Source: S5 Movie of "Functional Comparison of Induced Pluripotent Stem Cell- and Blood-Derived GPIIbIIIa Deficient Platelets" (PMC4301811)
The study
The authors make induced pluripotent stem cells (hiPSCs) from blood T-lymphocytes of a healthy control and of a patient with Glanzmann thrombasthenia (GT), an inherited platelet disorder affecting the fibrinogen receptor integrin αIIbβ3; this patient has two ITGA2B mutations. They differentiate the hiPSCs into megakaryocytes and platelets and compare these with the donors' blood platelets.

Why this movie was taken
It is the GT-hiPSC-derived platelet example in a set that also films control and blood platelets. Cells from culture supernatant (days 24 to 30 of differentiation) were put in a fibrinogen-coated well with the agonists ADP (5 µmol/l) and thromboxane A2 (2.4 µmol/l). Single panel, differential interference contrast, 40× objective, no fluorescent marker: grey levels show relief, not a protein. First image after 1 min, then one per minute; 6 frames. No clock is printed. Scale bar 10 µm. The supernatant holds mixed cells and debris; the paper does not identify the large bright object at the left edge.

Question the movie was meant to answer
How do the shape, outline and surface contact of a patient hiPSC-derived platelet behave over time on fibrinogen with agonists present?

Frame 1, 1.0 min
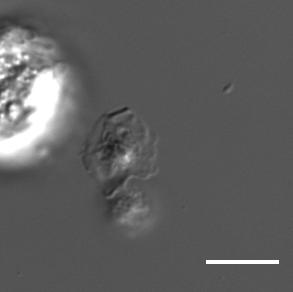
The particle beside the large unidentified cell is taken to be a platelet made from the patient's hiPSCs, and the test is whether it can grip fibrinogen and spread. In normal platelets, ADP (through P2Y1 and P2Y12) and thromboxane A2 (through TP) raise calcium and activate Rap1 and talin, switching αIIbβ3 to its high-affinity form. Fibrinogen-bound αIIbβ3 then signals back to the cytoskeleton, and actin pushes out filopodia and lamellipodia while granules gather centrally. The patient's ITGA2B mutations affect the αIIb subunit, so the agonists may still signal while the adhesive step fails. Blood platelets from another GT patient, with no αIIbβ3, barely stuck to fibrinogen [PMC5838801], so firm contact here would point to residual αIIbβ3 or another receptor such as αvβ3.

At 1 min the particle is already thin and broad, roughly 10 by 12 µm, which is large for a platelet. Its low, irregular margin surrounds a rougher centre, probably organelles and granules, and no clear filopodia stick out. A thicker, blurred body, lying partly above the focal plane, abuts its lower margin; it could be part of the same particle or a neighbour. The flatness could mean rapid spreading, but a folded membrane fragment that settled flat would look similar. One frame cannot show adhesion. An advancing margin would support active spreading, but a fixed outline would not exclude earlier spreading: in a companion movie a broad control hiPSC-derived platelet keeps a nearly constant area.

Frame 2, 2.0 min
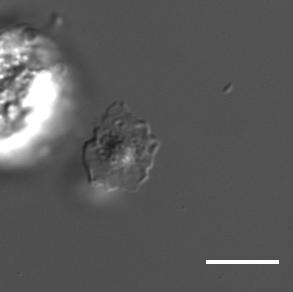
The particle is reshaping its edge without clearly gaining ground. Its margin pushes out about 1 to 1.5 µm in two places, into a narrow lobe at the end away from the blurred body and along parts of the opposite edge. It draws in slightly beside the lobe and by about 1 µm at the lower corner facing away from the large cell, and the tongue that met the blurred body has gone. The footprint therefore stays near 11 by 12.5 µm. The once faint outline is now crisp and scalloped, with a steep rim facing the large cell that may be thickened or curled. The granular centre has barely moved, suggesting some hold on the surface.

Actin-driven protrusion at some points and withdrawal at others would produce this exchange. Too little working αIIbβ3 to anchor new membrane could explain why it brings little gain, but nothing here reports adhesion or actin. Loose membrane unfolding or moving with the fluid could look similar.

The blurred body no longer lies where it did; an out-of-focus glow now sits about 5 µm away, on the margin nearer the large cell. It may be a separate or loosely tethered piece that shifted, or a raised part of the platelet itself.

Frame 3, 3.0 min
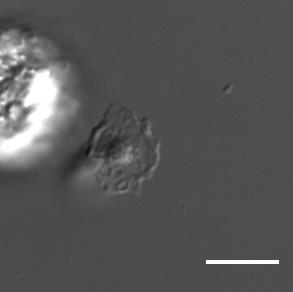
The platelet is drawing in along the side facing the large cell. The lower part of that margin has withdrawn by about 1.5 µm, and a blurred, raised flap runs outward from the end of the steep rim, as if membrane there has lifted or folded off the fibrinogen. The out-of-focus glow seen at 2 min has thus moved about 3 µm further along the margin. Its continuity with the rim makes it more likely a raised part of this platelet than a separate piece, though overlap remains possible.

Elsewhere the edge keeps remodelling: the narrow end lobe has broadened into a smooth, thin sheet, and the notches on the far side have shifted. The granular centre stays put, so contact there probably persists while the periphery slips.

Protruding membrane held by too few αIIbβ3-fibrinogen bonds could give way like this under contraction, although passive peeling, or ordinary ruffling in which a sheet folds back, would look similar. A ring about 1.5 µm across near the lower margin could be a vacuole or a membrane fold.

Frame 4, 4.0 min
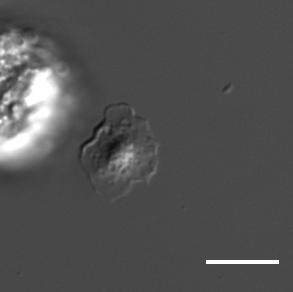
The platelet has recovered the side it had drawn in and gained ground overall. The raised, blurred flap is gone, and the edge facing the large cell now lies in focus about 1 to 1.5 µm beyond its previous position. A thin sheet fills the lower part, while the steep rim above it persists as a conspicuous ridge, so membrane there is still thickened or upturned. The flap may have settled back onto the surface or been pulled in, so the lifting noted at 3 min was not the start of detachment.

The lower edge has also pushed out about 1 µm at a new tip, but beside it the margin has drawn in and the small ring has vanished, which suits a transient fold better than a stable vacuole. The end lobe is now blunt and smooth-edged. The footprint has grown by roughly a tenth, to about 11 by 14 µm.

Gain clearly exceeding retraction in this minute suggests a real, if small, spreading step, with contacts perhaps provided by αvβ3 or residual αIIbβ3; unfolding of slack membrane could also contribute. The centre stays in place with stronger relief, possibly from granules or cytoplasm gathering there, though a small focus shift could contribute.

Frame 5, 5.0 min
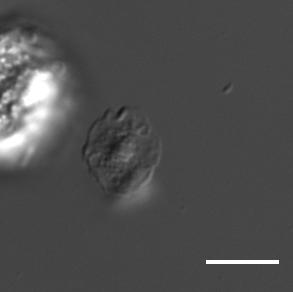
The platelet has pulled in the thin projections it had just extended while filling the gaps between them, rounding into an oval. The end lobe has collapsed to a short, steep ridge, probably folded membrane, and the lower tip and the margin beside it facing the large cell have withdrawn by up to about 1 µm. The upper shoulders on both sides and the far edge have moved outward by 0.5 to 1 µm, and the lower notch has filled in. Its length is back to about 12.5 µm, but its area has changed little, so most of the ground gained at 4 min has been redistributed rather than lost. A blurred, raised flap again overhangs the lower margin, now on the side away from the large cell and hiding part of the edge, so lifting recurs at a new site.

Local contraction of poorly held sheets together with protrusion elsewhere could account for this exchange, though passive folding of loose membrane remains possible. A small focus shift is an unlikely cause, since the speck nearby looks unchanged.

The centre stays in place, suggesting some persistent contact, but its relief has roughly halved, which argues against the steady central gathering of granules suggested at 4 min. New ring-like outlines near two edges could be folds or vacuoles.

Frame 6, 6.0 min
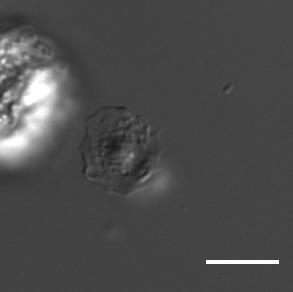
The platelet has opened out again, so the rounding at 5 min was not the start of detachment. The folded ridge at its end has given way to a smooth, thin sheet, and the edge facing the large cell has advanced about 1 µm both at its upper shoulder and lower down, where it forms a blunt corner. On the far side the upper edge has drawn in by about half a micrometre, and new steep folds mark where membrane has probably buckled. The footprint is about 11 by 12.5 µm.

The raised, blurred flap has shifted about 2 to 3 µm along the margin, away from the large cell, which suggests loosely held membrane, though a tethered fragment remains possible. The ring-like outlines seen at 5 min have gone, favouring transient folds over stable vacuoles.

Over five minutes the centre has kept its place while the edge advanced and withdrew by 1 to 1.5 µm at a time, without clear filopodia. The notches and lobes have partly filled in, so the area is now roughly a tenth to a fifth larger than in the first three minutes although the length and width have barely changed. That fits active actin remodelling with slow, limited spreading. Weak αIIbβ3 anchorage could limit it, but the persistent central position suggests some grip, and this movie alone cannot prove the integrin defect is the cause.

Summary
In normal platelets, ADP and thromboxane A2 signal through Rap1 and talin to activate αIIbβ3. Fibrinogen binding then anchors actin-driven protrusions, so the platelet spreads. This patient-derived platelet, whose ITGA2B mutations affect αIIb, remodelled its edge continually and gained only a little area. At 1 min it was already thin and about 10 by 12 µm, so any initial flattening was missed. At 2 min its margin was scalloped, with a narrow end lobe, and by 3 min it had drawn in on the side facing the large cell as a raised flap moved along there. At 4 min that side re-extended and the platelet reached its greatest length, about 14 µm. At 5 min it rounded into an oval and the flap reappeared on the other lower side; at 6 min it opened toward the large cell again. Its area was roughly 80 to 90 µm² in the first three minutes and 92 to 105 µm² in the last three, with the flap hiding some edge. The centre stayed in place. Actin protrusion on limited contacts, perhaps through αvβ3 or residual αIIbβ3, probably explains this; passive movement of loose membrane could contribute.

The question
The platelet changed outline in every frame, from irregular (1 min) to scalloped (2 min), lobed (4 min), oval (5 min) and rounded with corners (6 min), with a small net gain in area and no clear filopodia. Its fixed centre suggests some surface contact, while the edges advanced, lifted and withdrew. In the companion movie of a control hiPSC-derived platelet with lamellipodia, the cell is far broader (about 27 µm) and also gains no area, but its edge shifts only about 0.1 µm per minute on average, against about 0.5 µm here. The unsteady edge is therefore a clearer contrast with that control than the lack of expansion. The movie answers the shape and outline part clearly at one-minute resolution, but surface contact only partly, because DIC does not measure adhesion. One patient platelet and one control of different size and perhaps different stage cannot establish that the integrin defect is the cause.

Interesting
1. The blurred flap lay along the margin at 1, 2, 3, 5 and 6 min and was absent at 4 min. It moved toward the large cell by about 5 and then 3 µm, then reappeared on the opposite lower side and moved away by 2 to 3 µm. It could be a travelling ruffle, a bleb or a tethered fragment, and may not be the same structure throughout. Confidence that its position changes is high, low on its identity. Fast z-stacks with membrane and actin labels, with and without an actin inhibitor, would separate these.

2. The particle stays on fibrinogen and keeps its centre fixed, whereas blood platelets from a GT patient lacking αIIbβ3 barely adhered to fibrinogen [PMC5838801]. In another companion movie a broadly spread GT-hiPSC-derived cell, presumably the named megakaryocyte, also holds a wide, folding margin. Residual αIIbβ3, αvβ3 or non-specific settling could explain this; confidence in the fixed position is high, in the cause low. Interference reflection microscopy with αIIbβ3 and αvβ3 blockade, plus ITGA2B correction, would test it.

3. The particle is already 10 to 12 µm wide at 1 min, broad compared with resting blood platelets (2 to 5 µm) [PMC12722799], though well below the broadest control hiPSC-derived example. It might be a preplatelet or megakaryocyte fragment rather than a mature platelet. The size is secure, the identity uncertain. CD42b, tubulin-ring and granule staining after filming, plus a DNA stain, would test this.

